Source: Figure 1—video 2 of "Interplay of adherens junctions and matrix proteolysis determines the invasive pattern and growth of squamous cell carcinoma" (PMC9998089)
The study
The authors combine experiments and a computational cell model to ask which factors, such as adhesion between cells, adhesion to matrix and matrix breakdown, influence how squamous cell carcinoma cells invade surrounding matrix.

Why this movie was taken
It is one of four movies accompanying the opening survey of patient tumours. Human oral/head and neck squamous cell carcinoma tissue was cut into pieces of roughly 1 mm³, embedded in a collagen I/Matrigel gel and filmed live. The caption does not restate the preparation, but the text and the figure it belongs to point to these explants. No genetic change or drug is described. Single panel, greyscale phase contrast, with no fluorescent marker. The methods give one image every 10 min; the file holds 329 frames, of which about 111 are distinct, so many are repeats. No clock or scale bar is visible in the frames supplied, and total duration is not stated.

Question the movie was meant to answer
Do cells from the tumour tissue move into the surrounding matrix over time, and if so, how are they arranged and how do they move?

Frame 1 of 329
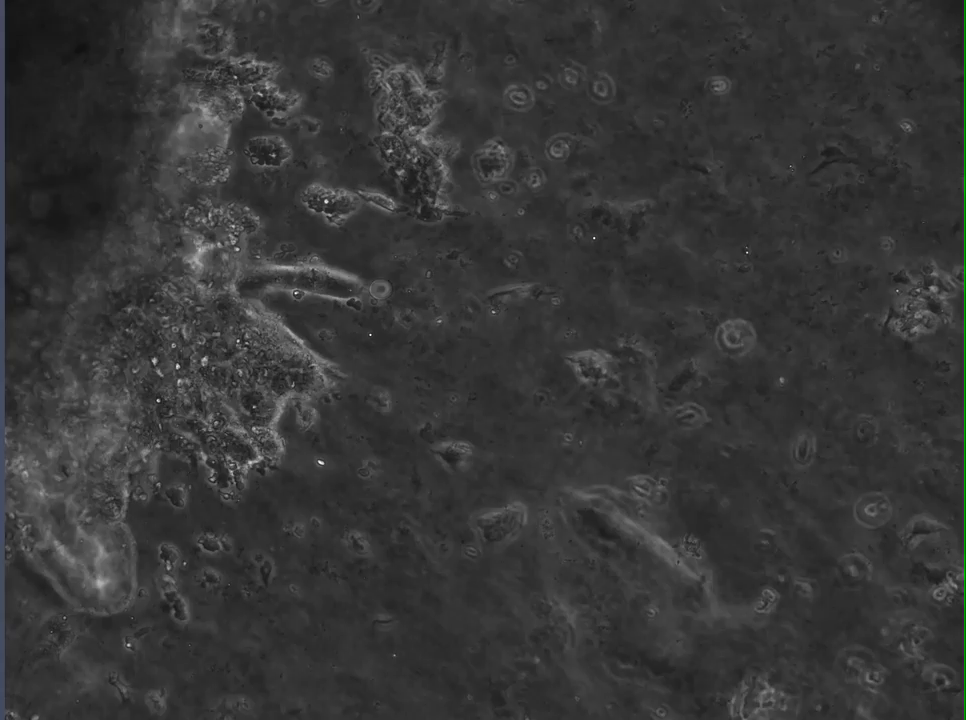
A piece of human oral squamous carcinoma sits in a collagen I/Matrigel gel, and the question is whether its cells leave the tissue and enter that matrix. Squamous carcinoma cells descend from stratified epithelium and often keep the cadherin junctions and desmosomes that hold keratinocytes together, so they commonly invade as groups. To advance, they must grip matrix through integrins, pull with actomyosin, and squeeze through or digest the fibres. In organotypic cultures, fibroblasts that remodel the matrix promote invasion by squamous carcinoma cells (PMC2816649). An explant probably carries such stromal cells too, but phase contrast alone cannot identify them.

The explant is too thick to resolve inside, and its edge is uneven. A broad lobe of tightly packed, granular cells juts into the gel, ending in finger-like lobules on one side and a tapered corner on the other. Above it the tissue already sends out one slender, multicellular projection, whose tip stops just short of a free round body. Below lies a smooth-contoured, rounded lobe. Clumps, single round bodies and a small elongated cell beneath the lower lobe already lie apart from the explant, so their separation is not evidence of migration. Likewise, the lobe and the projection could be early collective outgrowth or simply how the tissue was cut. Invading cells should extend the margin into gel that is now empty, as connected strands or as separate cells.

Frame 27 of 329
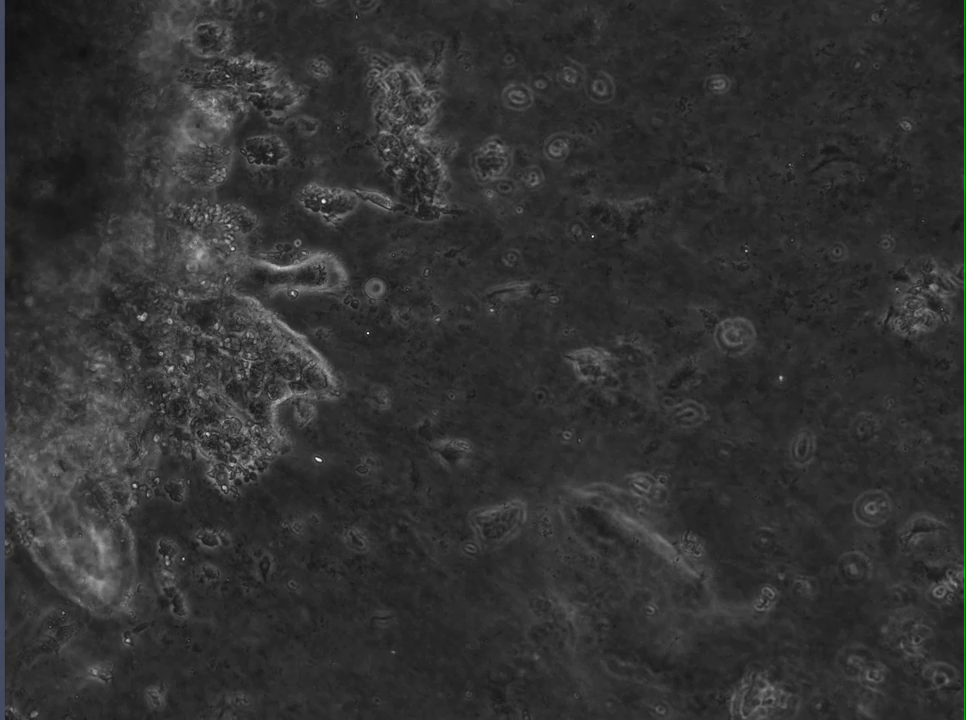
The explant's edge is tightening and rounding up rather than invading. The slender projection above the broad lobe pulls back by about the width of the round body ahead of it, and its tip swells into a rounded knob on a narrowing neck. On the lobe, separate finger-like lobules merge into a smoother, continuous margin, and its upper edge bows gently outward. Nearby detached clumps hold their positions, so local tissue remodelling explains this better than drift of the gel.

Cohesive tissue behaves this way when cell-cell adhesion and actomyosin tension at its surface minimise exposed edge. Here that is probably the cause, although elastic recoil after cutting or local contraction by stromal cells could contribute. If every 10-minute image was kept, the interval is roughly an hour and a half.

No single cell is seen leaving the tissue, and the scattered round bodies stay put. The exception is the small elongated cell already lying in the gel beneath the lower lobe: it stretches, rounds up and shifts about, so at least one free cell is alive and motile. It may be stromal or immune, but its origin is not recorded. The margin's cells so far move as a connected mass.

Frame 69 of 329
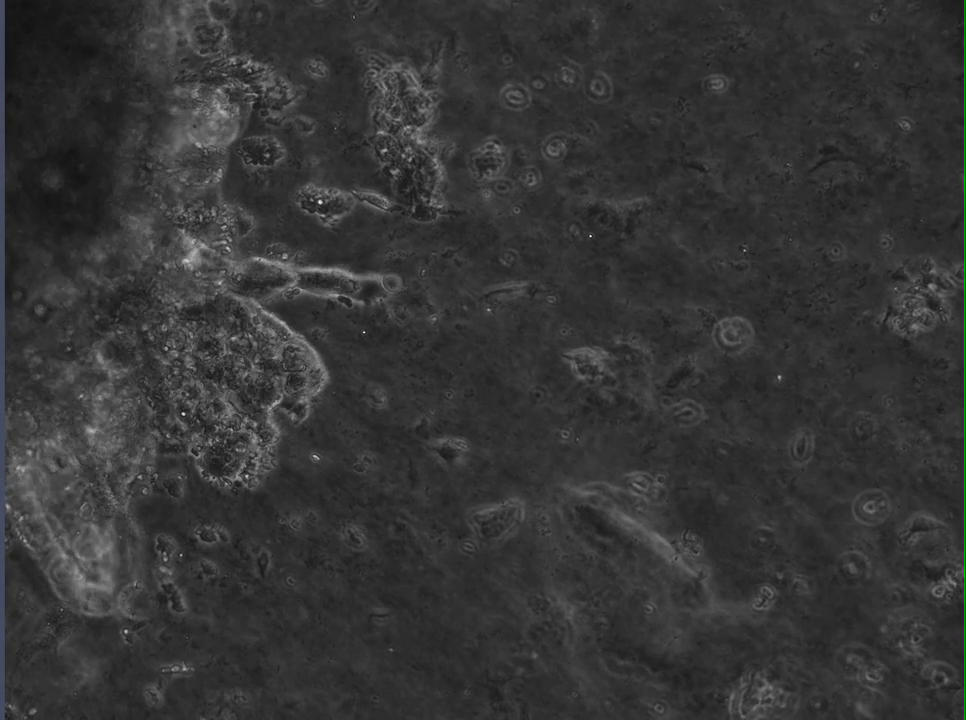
The explant now advances into the gel through one narrow, connected strand, so the earlier reading of rounding up rather than invading no longer holds for the projection above the lobe. Its knob flattens and stretches into a finger that stays joined to the tissue. The finger first regains the ground it had lost, slows, then reaches the round body ahead, while its base thickens. That body shifts outward only after contact although its neighbours hold still, so the strand is probably pushing it, carrying it or deforming the gel around it.

Cells at the tip probably grip matrix and pull while junctions transmit force to followers. Thickening at the base suggests more cells are feeding in, but the knob's narrowing means some of the lengthening is reshaping. A stromal leader or pre-existing track cannot be excluded.

The broad lobe does the opposite: its tapered corner withdraws into a blunt, rounded front, consistent with cohesion and surface tension. Invasion is therefore local, not a uniform advance of the margin.

Beneath the lower lobe the lone cell reaches debris at the lobe's edge, alternates between a compact and a stretched, once forked, shape, then crawls off into the gel several times faster than the strand moves, which suggests a different cell type.

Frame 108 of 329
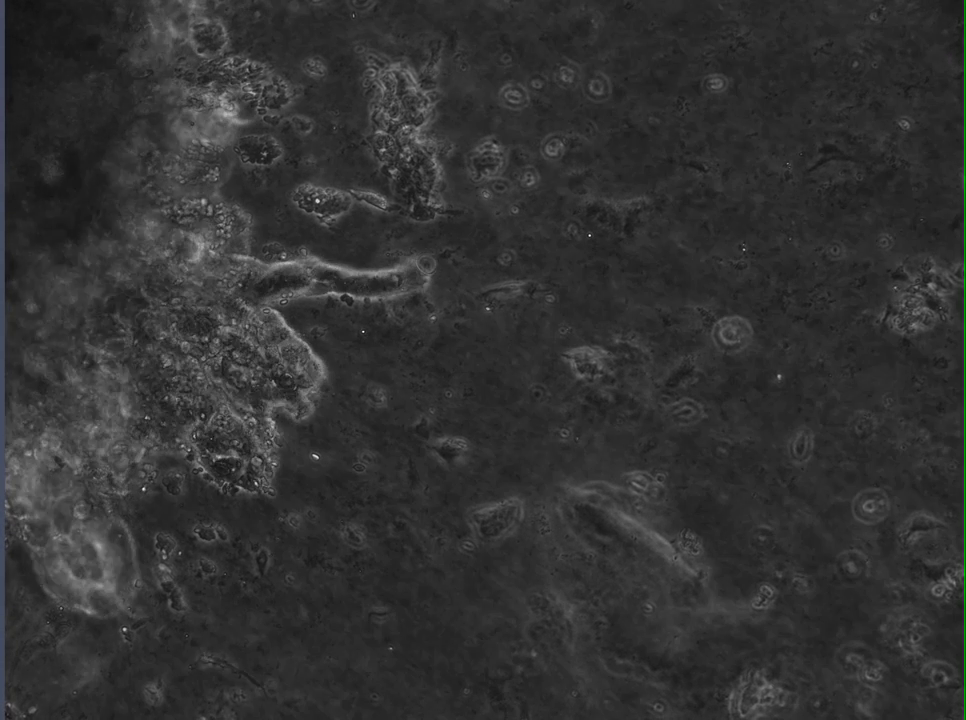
The connected strand keeps invading as a multicellular finger, while the broad lobe beside it stays cohesive and makes no net advance. The strand's tip moves farther into the gel in small, fairly steady steps and its shaft stays about as thick as before, so stretching alone explains this poorly. The constriction between base and shaft also shifts outward, suggesting that followers move forward and the explant feeds in more cells. Probably, tip cells pull on matrix while junctions and actomyosin along the strand's sides hold the column together, though pushing from behind would look similar.

The round body still travels at the tip while nearby clumps stay put, which argues against general gel drift. It could be pushed, or it could be a cell attached to the strand.

The lobe reshapes its lobules and its upper edge withdraws slightly from the strand's base. The lower lobe rounds into a sac-like outline, perhaps by contraction. No cell clearly detaches.

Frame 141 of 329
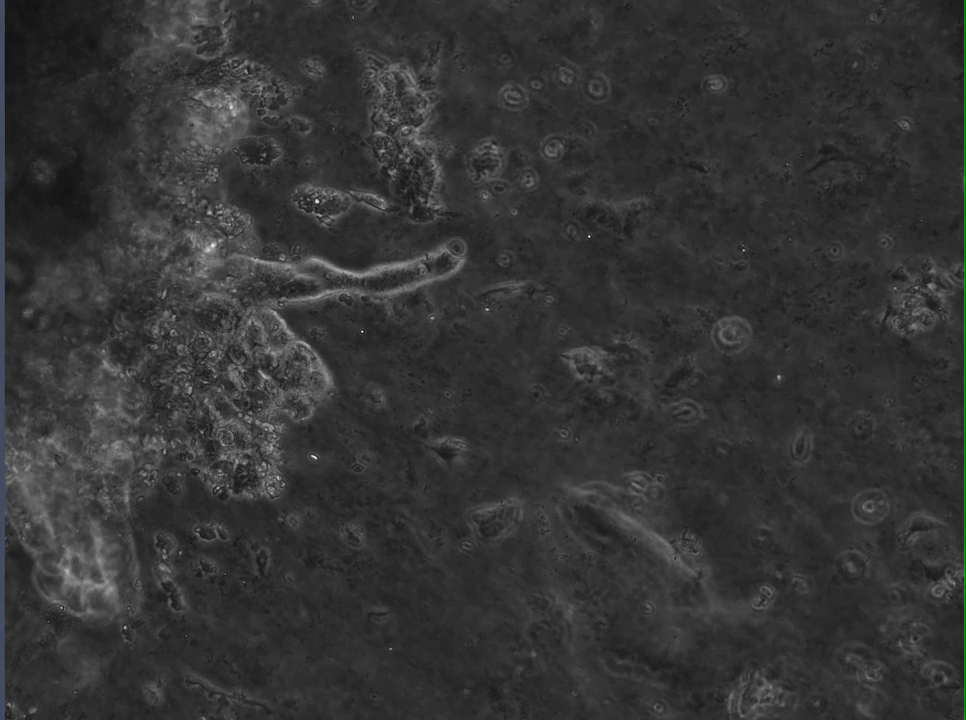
The strand is still invading as one connected column, but its advance is slowing. The tip covers most of its new ground early, then creeps forward at about half its initial speed and turns toward the side bearing the large detached clump. Uneven matrix resistance, or a few tip cells pulling in a new direction, could cause the turn. The shaft does not thin. The bulge on its upper edge and the pinch farther along stay where they were, while borders inside the shaft slide outward past them at nearly the tip's speed. Followers are therefore probably moving up behind the tip through a channel whose outline is locally fixed, perhaps by the surrounding matrix.

The round body now sits at the strand's blunt end and overlaps it. That makes an attached or incorporated cell more likely than an object merely being pushed, though overlap in depth could look the same.

The broad lobe edges forward only slightly, while its internal clefts shift and its lobules blend together. Its cells are therefore probably rearranging while staying cohesive. The lower lobe narrows and folds, so its sac-like rounding was temporary. No cell clearly detaches.

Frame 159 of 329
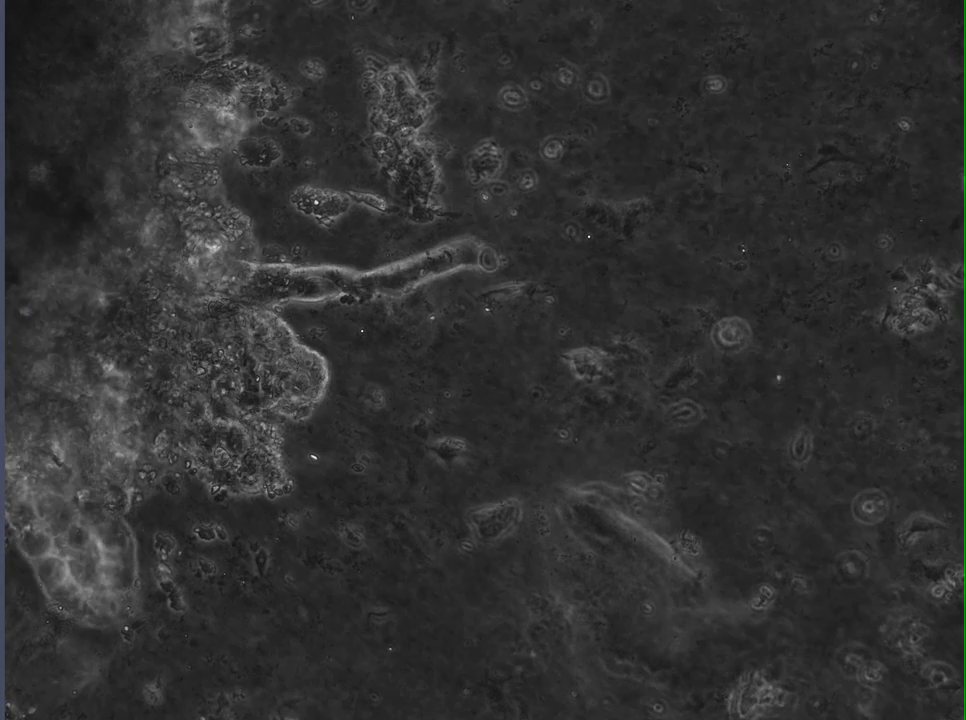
The strand picks up its advance again, so the slowdown was temporary. Its tip creeps steadily outward, then bends away from the large detached clump, reversing its previous turn. A column that keeps moving while changing heading suggests that its front is steered locally, probably as tip cells shift their grip on uneven matrix, though resistance deflecting a pushed column could do the same. The round body stays at the tip through this bend, further favouring an attached or incorporated cell.

The bulge near the base flattens, but the constriction beyond it holds its place, while dark borders inside the shaft keep shifting outward. Cells stored in the bulge have probably moved into the shaft through this fixed narrow point, although some stretching may now contribute.

The broad lobe briefly forms a notch, then smooths into a rounded bulge without net advance, consistent with rearrangement under cohesive tension. The lower lobe widens again and shows rounded compartments, possibly cell nests or fluid-filled spaces; a focus shift could also reveal them. No cell clearly detaches.

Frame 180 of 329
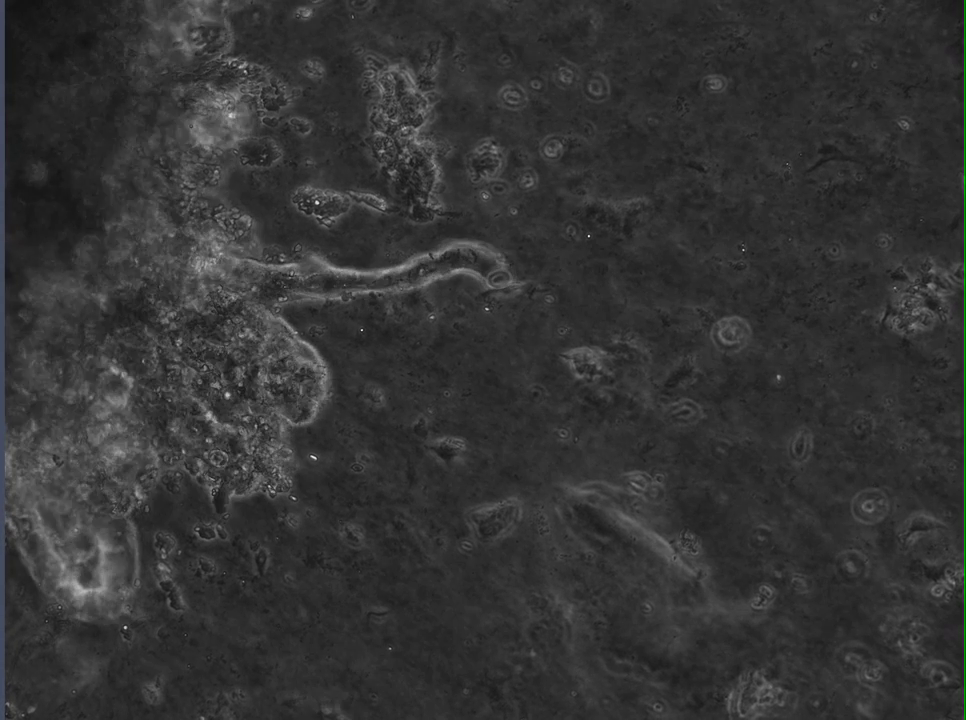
The strand now spends more on steering than on lengthening. Its end curls farther away from the large detached clump, continuing the earlier bend, while the tip gains little ground until a small late advance. The round body stays in the tip through the turn. The constriction again shifts outward along a shaft that now looks more even in width, which fits cells redistributing within a connected column. The hook lies against a thin, elongated structure ahead; this could be a cell or fibre giving the tip cells a grip, or merely an obstacle.

The broad lobe first draws into a blunt point, then relaxes into a wide dome with a sharp cleft beneath it. This probably reflects competition between local protrusion and cohesive tension, and yields almost no net advance.

The lower lobe's compartments give way to one central dark space inside a thick rim. Fluid-filled spaces may have merged, although collapse or a shift in focal depth could look similar. No cell clearly detaches.

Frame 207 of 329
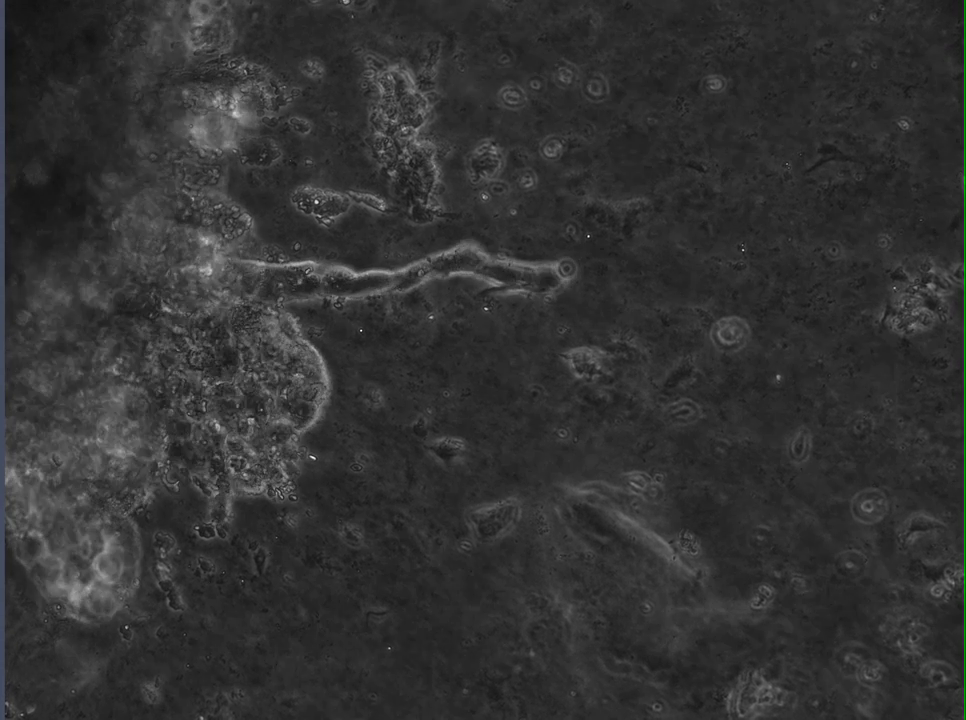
The strand resumes lengthening by redirecting its front: its tip straightens out of the hook and advances into new gel, with the round body still at its end. The cells go over or alongside the thin, elongated structure that lay ahead, which now shows as a pointed spur along the column's underside. That structure keeps the place and shape it had before the strand arrived, so it is a matrix feature or immobile object rather than a protrusion left by the strand. It could have guided or deflected the tip, since the hook straightens along it. The shaft becomes more uneven and slightly narrower in places, so stretching probably contributes alongside movement of followers.

The broad lobe rounds outward and largely fills the cleft beneath its dome, while internal boundaries blur, consistent with continued cohesive rearrangement. From its lower edge, a short peg lengthens early and reaches a small clump, a second local outgrowth that remains connected.

The lower lobe regains several rounded compartments, which weakens the earlier suggestion that its spaces had permanently merged; reversible folding or a focus change fits better. No cell clearly detaches.

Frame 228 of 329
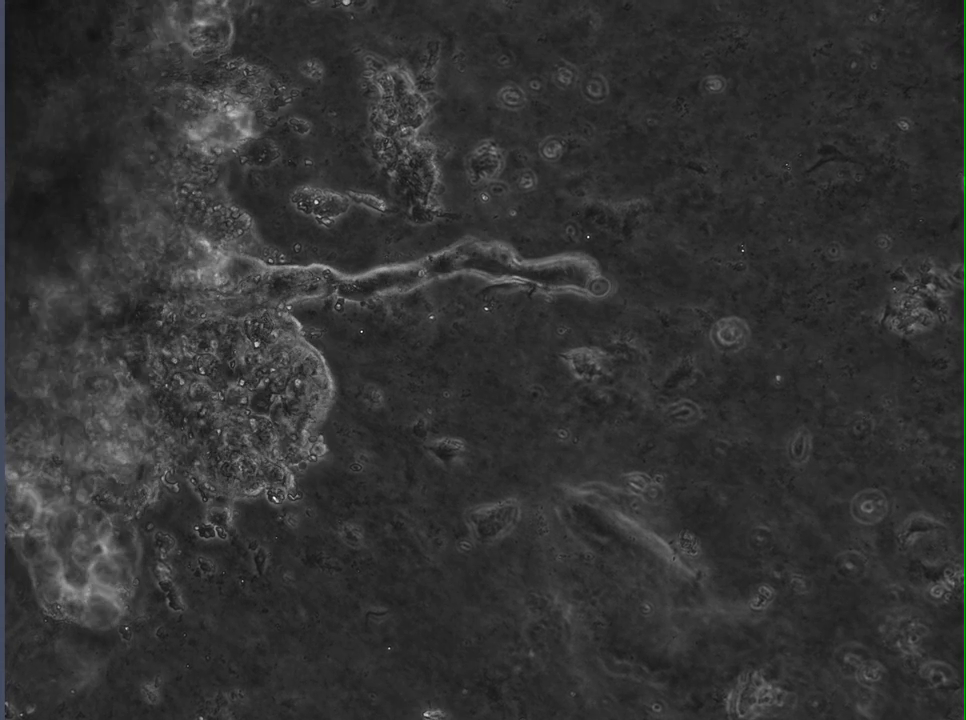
The strand keeps invading as a connected column and steers again. Its tip advances in uneven steps, with stalls between them, while bending away from the large detached clump. The round body stays at the front and now sits on the leading side of the turn, so it could be a cell helping to lead, though it may simply be carried. The thin, immobile structure under the column stays in place as the shaft passes it, and the column's lower edge runs along it, so it may be acting as a local guide or boundary.

Behind this point, at the old bend, the shaft swells into a rounded, granular bulge, while the base near the explant narrows into a funnel. Followers have probably moved out of the base and accumulated where the column turns.

The broad lobe puts out a rounded bud on its lower flank that then collapses into a small granular lump. A failed protrusion or a blebbing, perhaps dying, cell would both fit. The peg does not extend further, and the lobe makes little net advance. No cell clearly detaches.

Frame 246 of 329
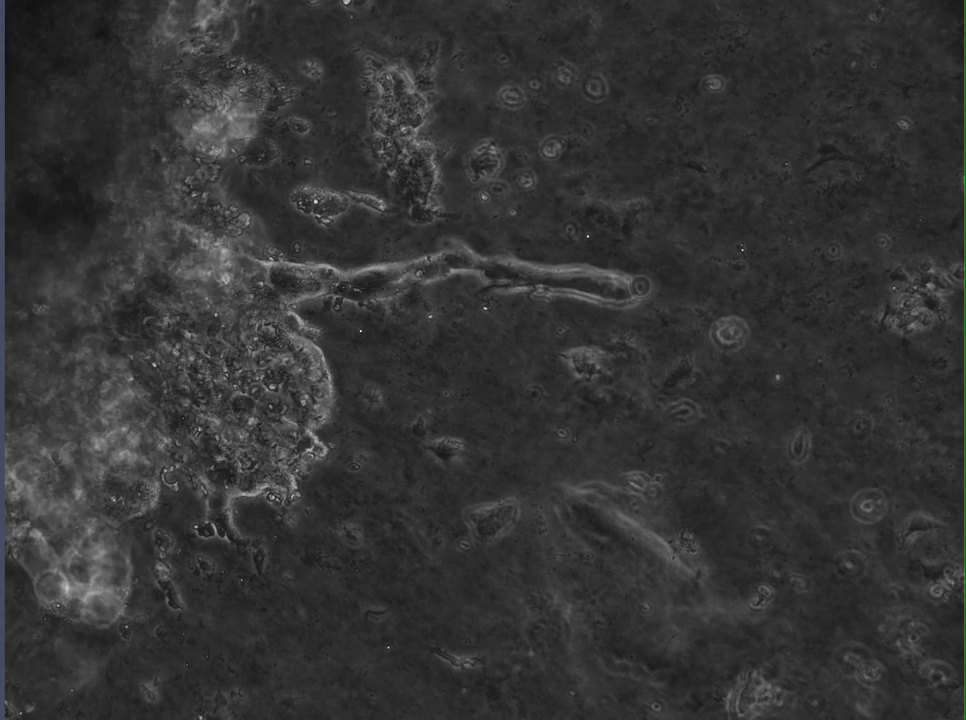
The strand resumes steady, persistent invasion. Its tip advances in similar small steps along a nearly straight course, with the round body still at the very end, so the last bend was a brief correction. The bulge at the old bend collapses while the funnel at the base shortens into a compact swelling shifted outward. Pulling from the front probably tightens the column as cells move out of the base. The shaft narrows near the old bend, so stretching likely contributes too, but the column does not break.

The peg beneath the broad lobe, which had stalled, becomes active again. It forks early, one side still touching the small clump while a new arm runs past it toward a neighbouring thin body, and the lobe margin beside it draws into a smooth concave arc. Such an arc suggests contractile tension between adhesion points, with the clumps perhaps serving as anchors.

The lobe's front hardly moves, and the lump on its flank only sharpens and reshapes. Between this lobe and the lower one, a small granular lobule rounds out. No cell clearly detaches.

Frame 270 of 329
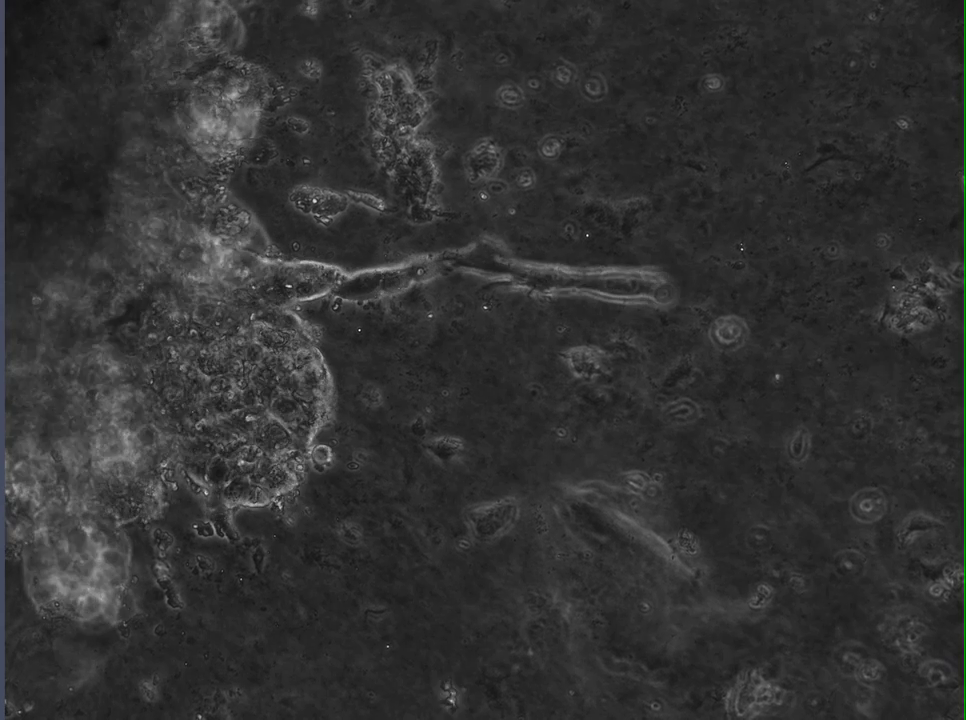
The strand keeps invading as a connected column, with its blunt end advancing in small steps, more slowly than just before. The front now extends slightly past the round body, which lies against one side of the tip, so that body is less likely to be the leader and more likely a passenger or one cell among several at the front. The old bend shifts outward with the distal shaft while the segment behind it thins to a neck. The front is therefore probably pulling, with stretching outpacing the supply of followers there.

The peg beneath the broad lobe stays attached to the small clump, though its longer arm shortens. The margin beside it bulges into the former arc, so the lobe's cells fill in between peg and corner without giving up that contact. The flank lump becomes a round bead still touching the margin, possibly an extruding or dying cell.

Far from the explant, a small elongated body moves through the gel, then becomes compact and reverses. It behaves like the lone motile cell seen earlier beneath the lower lobe and may be the same one. It is probably stromal or immune, but its origin is unknown. No cell clearly leaves the strand.

